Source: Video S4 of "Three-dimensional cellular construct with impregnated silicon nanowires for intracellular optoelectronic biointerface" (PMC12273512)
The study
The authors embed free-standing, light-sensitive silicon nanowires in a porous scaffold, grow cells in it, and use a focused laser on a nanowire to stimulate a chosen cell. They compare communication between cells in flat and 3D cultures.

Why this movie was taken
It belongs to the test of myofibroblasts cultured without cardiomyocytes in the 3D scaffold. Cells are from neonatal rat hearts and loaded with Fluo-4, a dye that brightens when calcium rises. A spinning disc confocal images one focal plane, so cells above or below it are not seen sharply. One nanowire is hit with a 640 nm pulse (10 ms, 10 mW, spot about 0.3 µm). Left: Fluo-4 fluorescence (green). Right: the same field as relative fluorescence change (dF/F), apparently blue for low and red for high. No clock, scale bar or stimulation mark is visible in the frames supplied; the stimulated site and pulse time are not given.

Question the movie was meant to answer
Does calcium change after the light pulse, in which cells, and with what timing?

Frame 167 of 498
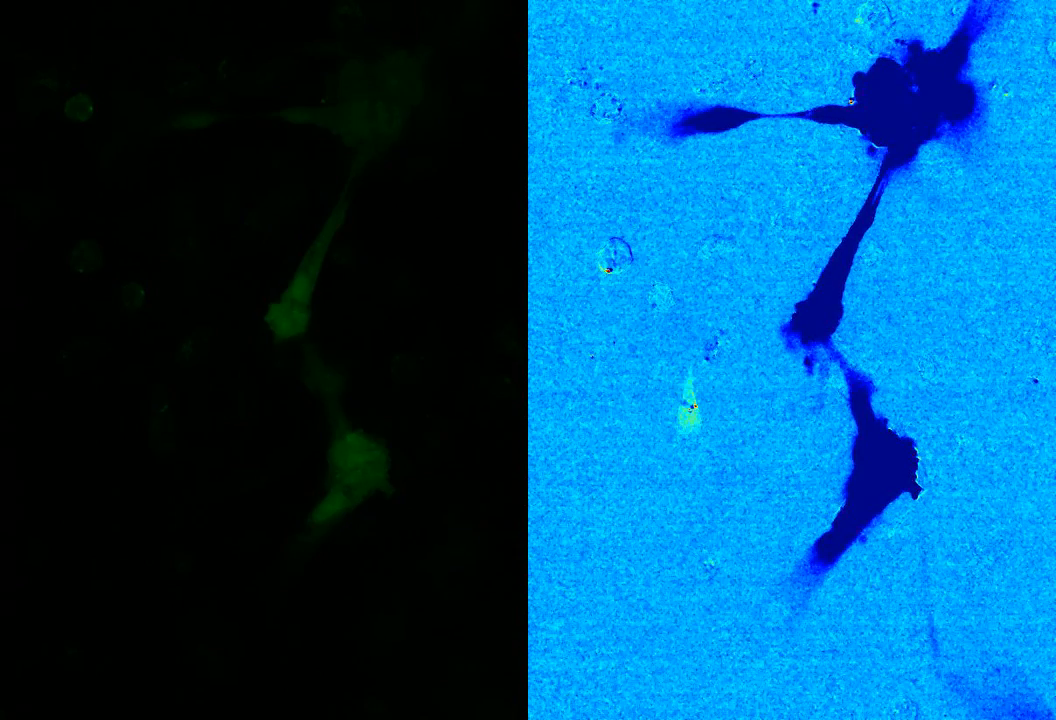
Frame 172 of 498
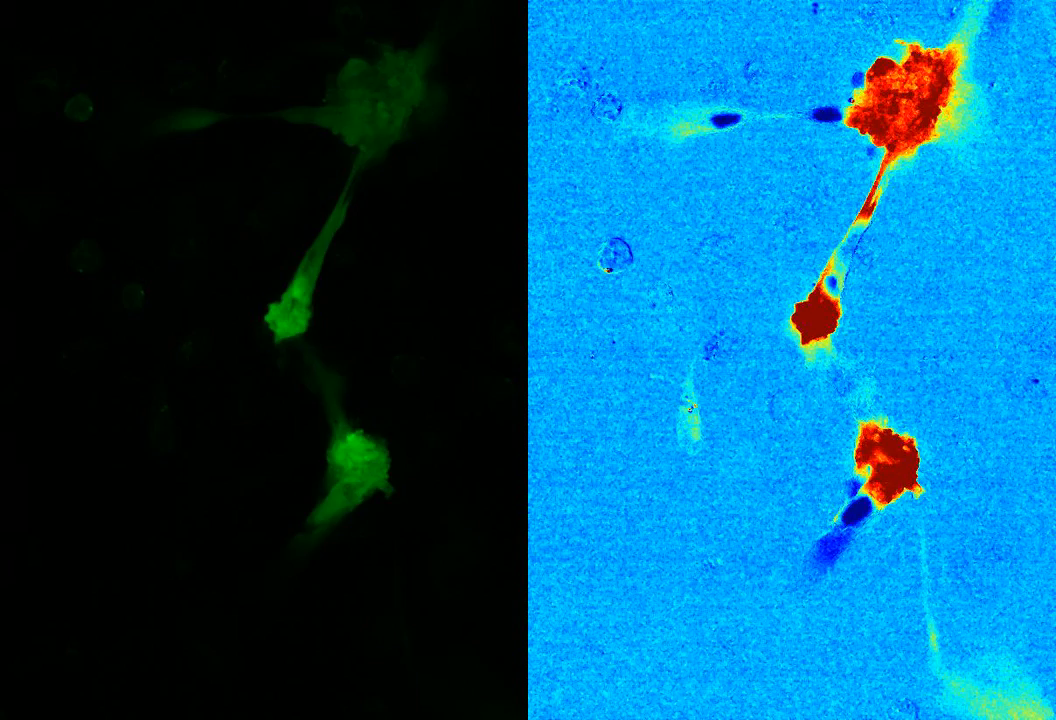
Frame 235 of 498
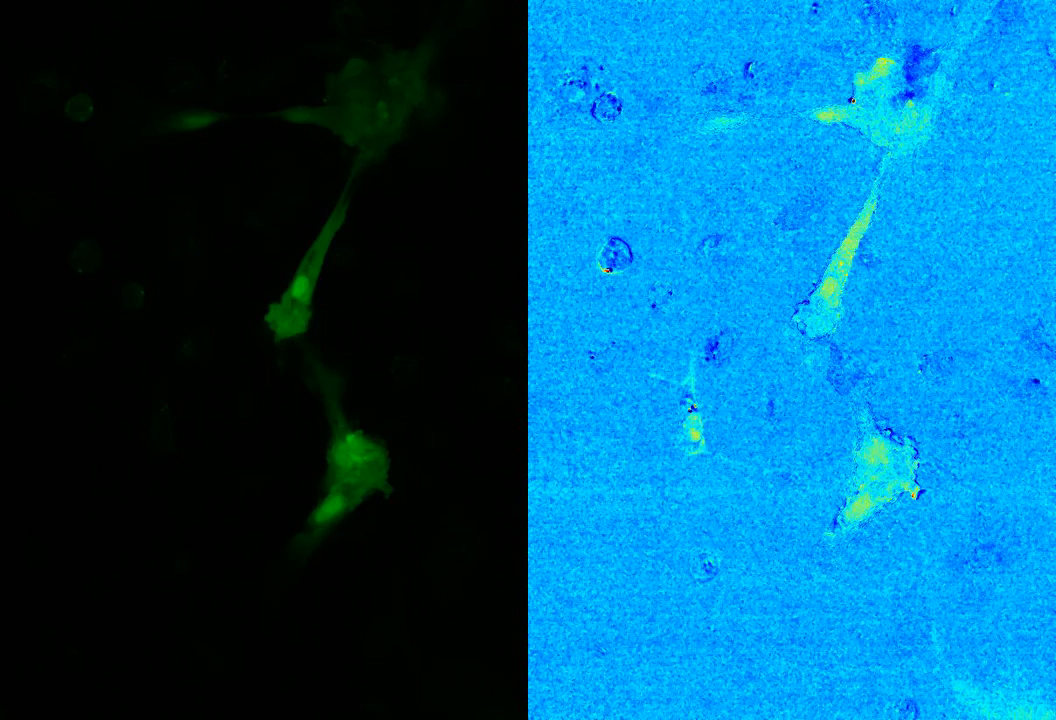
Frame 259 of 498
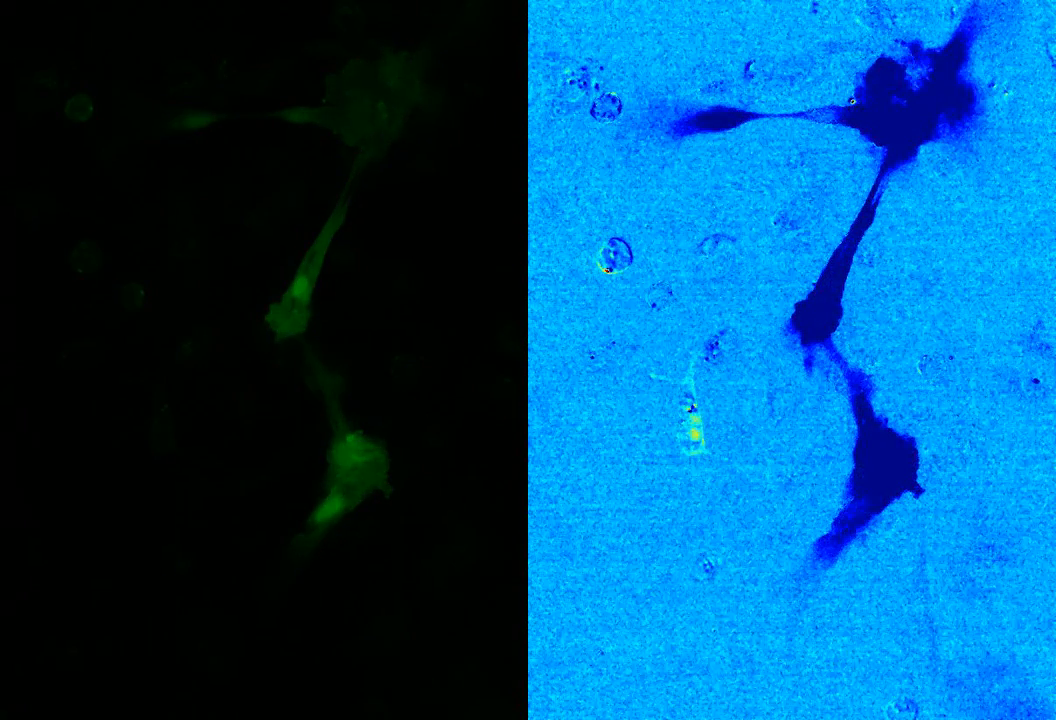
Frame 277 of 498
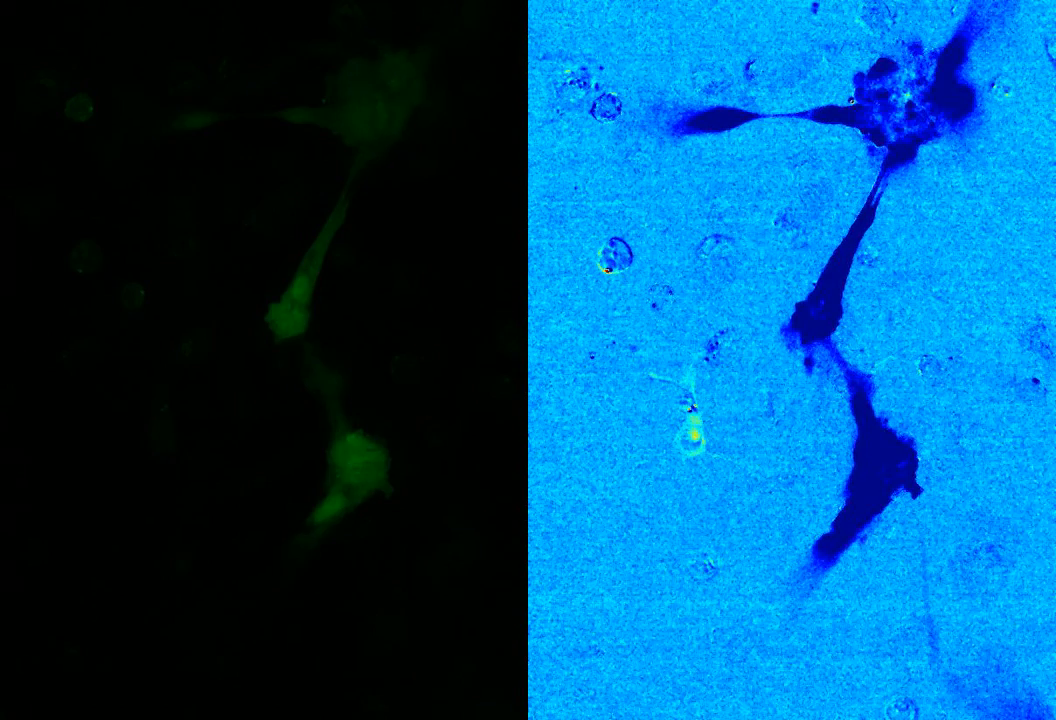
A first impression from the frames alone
A local, one-step, very long-lasting calcium rise that ignores the network. Seen: the cell is flat at 157, raised around a bright speck at 167, raised to its far end and along a thin process by 171-185, and still slightly raised at 498. It shows no network beats. Its step is larger than the shared brightening of other faint bodies. Inference: this is the best candidate for a light-struck nanowire response. Hundreds of frames of elevation suggest sustained entry, failure to clear calcium, or membrane injury rather than one release-and-pump cycle. No pulse mark or nanowire image confirms it.

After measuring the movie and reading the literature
Light-struck heart connective-tissue cell keeps calcium high
One small non-beating cell lights up with calcium around a bright speck and is still partly raised when the movie ends about 11 seconds later; the paper's own Figure 6A marks this very cell as the one whose silicon nanowire was hit by light.

Untested first: no laser log, no-nanowire light control, calcium-free medium or membrane dye accompanies these movies, so the mechanism is unknown.

The observation is real, and the source paper already reports it. A small cell outside the beating network is flat until frame 166. At frame 167 it jumps to 70% of its later peak; the full step is 27 times baseline scatter, and raw Fluo-4 brightness rises too. Of 19 faint bodies measured, only this one has the large lasting step. The rise is strongest at and below a bright speck and then fills the lower cell. It fades slowly, to 56-58% of peak at frames 300-345 and 34% at 498. At 4 of 4 other network bursts the cell hardly changes.

The check brought one correction. All 18 other faint bodies also brighten at frame 167, in proportion to their brightness, and mostly fade within several images. They do the same at the first frame of the file (correlation 0.92). The likely reason, inferred, is a short imaging pause or illumination change at the pulse. It predicts 3.6 of the struck cell's 23.2 units, so it does not explain the step, but it blurs the first image and perhaps the clock. Sampled patches in three other movies show no such jump.

The figure settles the identity. The supplement assigns Video S3 to Figure 6A, which shows this field, a flat co-culture of cardiomyocytes and myofibroblasts; the supplied background is wrong. The nanowire arrow and purple region sit on this cell, the pulse arrow meets the step, and the text calls these fluxes longer than 10 s. The first reader's nanowire guess was right, and it is the planned result.

A lasting rise occurs in 3 of 4 other movies, with 42%, 98% and none remaining at the end; it is not seen in the 3D co-culture, where the paper reports a brief transient. The case with none remaining ends below its start with parts of the cell dimmer. That may be dye loss, bleaching or shape change, so I no longer count it against injury.

Late values in our cell need care: 22% of its area ends below the starting level, beside bright edges. Slow clearance, sustained entry and injury remain inference. The network burst after the pulse was not early (interval 108 frames, then 109), so triggering is unproven here, but one prior interval is too few to argue. Verdict: confirmed, explained and plotted in the source; low interest.

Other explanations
1. Membrane or photothermal injury adding lasting entry: about 15-20% as a contributor, untested. For: long elevation, late shape change; in mmc3 the struck cell ends below its start (raw 50.6 -> 86.5 -> 47.4, with 23% of its area under 80% of the starting level), which fits dye loss, bleaching or shape change as well as recovery. Against: here the signal stays above baseline in raw green to the end (4.24 vs 3.88). I withdraw my earlier use of mmc3 as evidence against injury.
2. Field-wide optical change at frame 167: real (18 of 18 bodies) but explains about 3.6 of 23.2 units and fades; under 3% as the whole cause.
3. Spontaneous event: about 2%; onset meets the plotted pulse.
4. Spread from the beating network: under 2%; network cells show no clear rise at 167 and rise at 169-170, and 4 of 4 other bursts leave the cell unchanged. dF/F is floor-saturated in the network before its rise, so a tiny earlier rise could be hidden there.
5. Motion or focus: under 2% for the step, but real in late frames. Codec and repeated frames limit timing, and a pause at the pulse would make the clock across 166-167 uncertain.

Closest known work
PMC12273512 (opened): the same cell, event, trace and >10 s duration. Left over: only the optical transient at the pulse and the late shape effect, which are technical.
PMC10632396 (opened at passages): light-paced channelrhodopsin fibroblasts and myofibroblasts coupled to cardiomyocytes; same coupling question, but no nanowire and no lasting calcium step in the passages read.
PMC3653915 (listing only): myofibroblast calcium oscillations; periodic, not light-evoked.
The group's earlier nanowire papers (refs 22, 23) were not found in the open collection.

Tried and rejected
Network origin: 4 of 4 other onsets leave the cell unchanged. Cell-free background jump: none. Raw green agrees with dF/F. Repeated frames do not create the step.
Field-wide brightening, missed in my first pass: 18 of 18 bodies at 167, explained above; only the frame 334 image shows a larger one-image jump in the mean of these bodies, and it has no pulse, so this jump alone is not a unique pulse mark. The sampled bystander patches in mmc2, mmc3 and mmc5 show no matching jump at onset, which counts against it being a general pulse effect.
Whether the pulse triggered the network: onsets 62, 170, 279, 365, 470 (intervals 108, 109, 86, 105). The burst after the pulse was not early, but only one full interval precedes it and an imaging pause would alter it. A caution, not a finding.
The paper's green ROI: at the position scaled from Fig. 6A my trace shows no clear rise (72.2 before, 73.0 at most, then falling to 68.7), unlike the plotted trace; ROI placement is approximate.

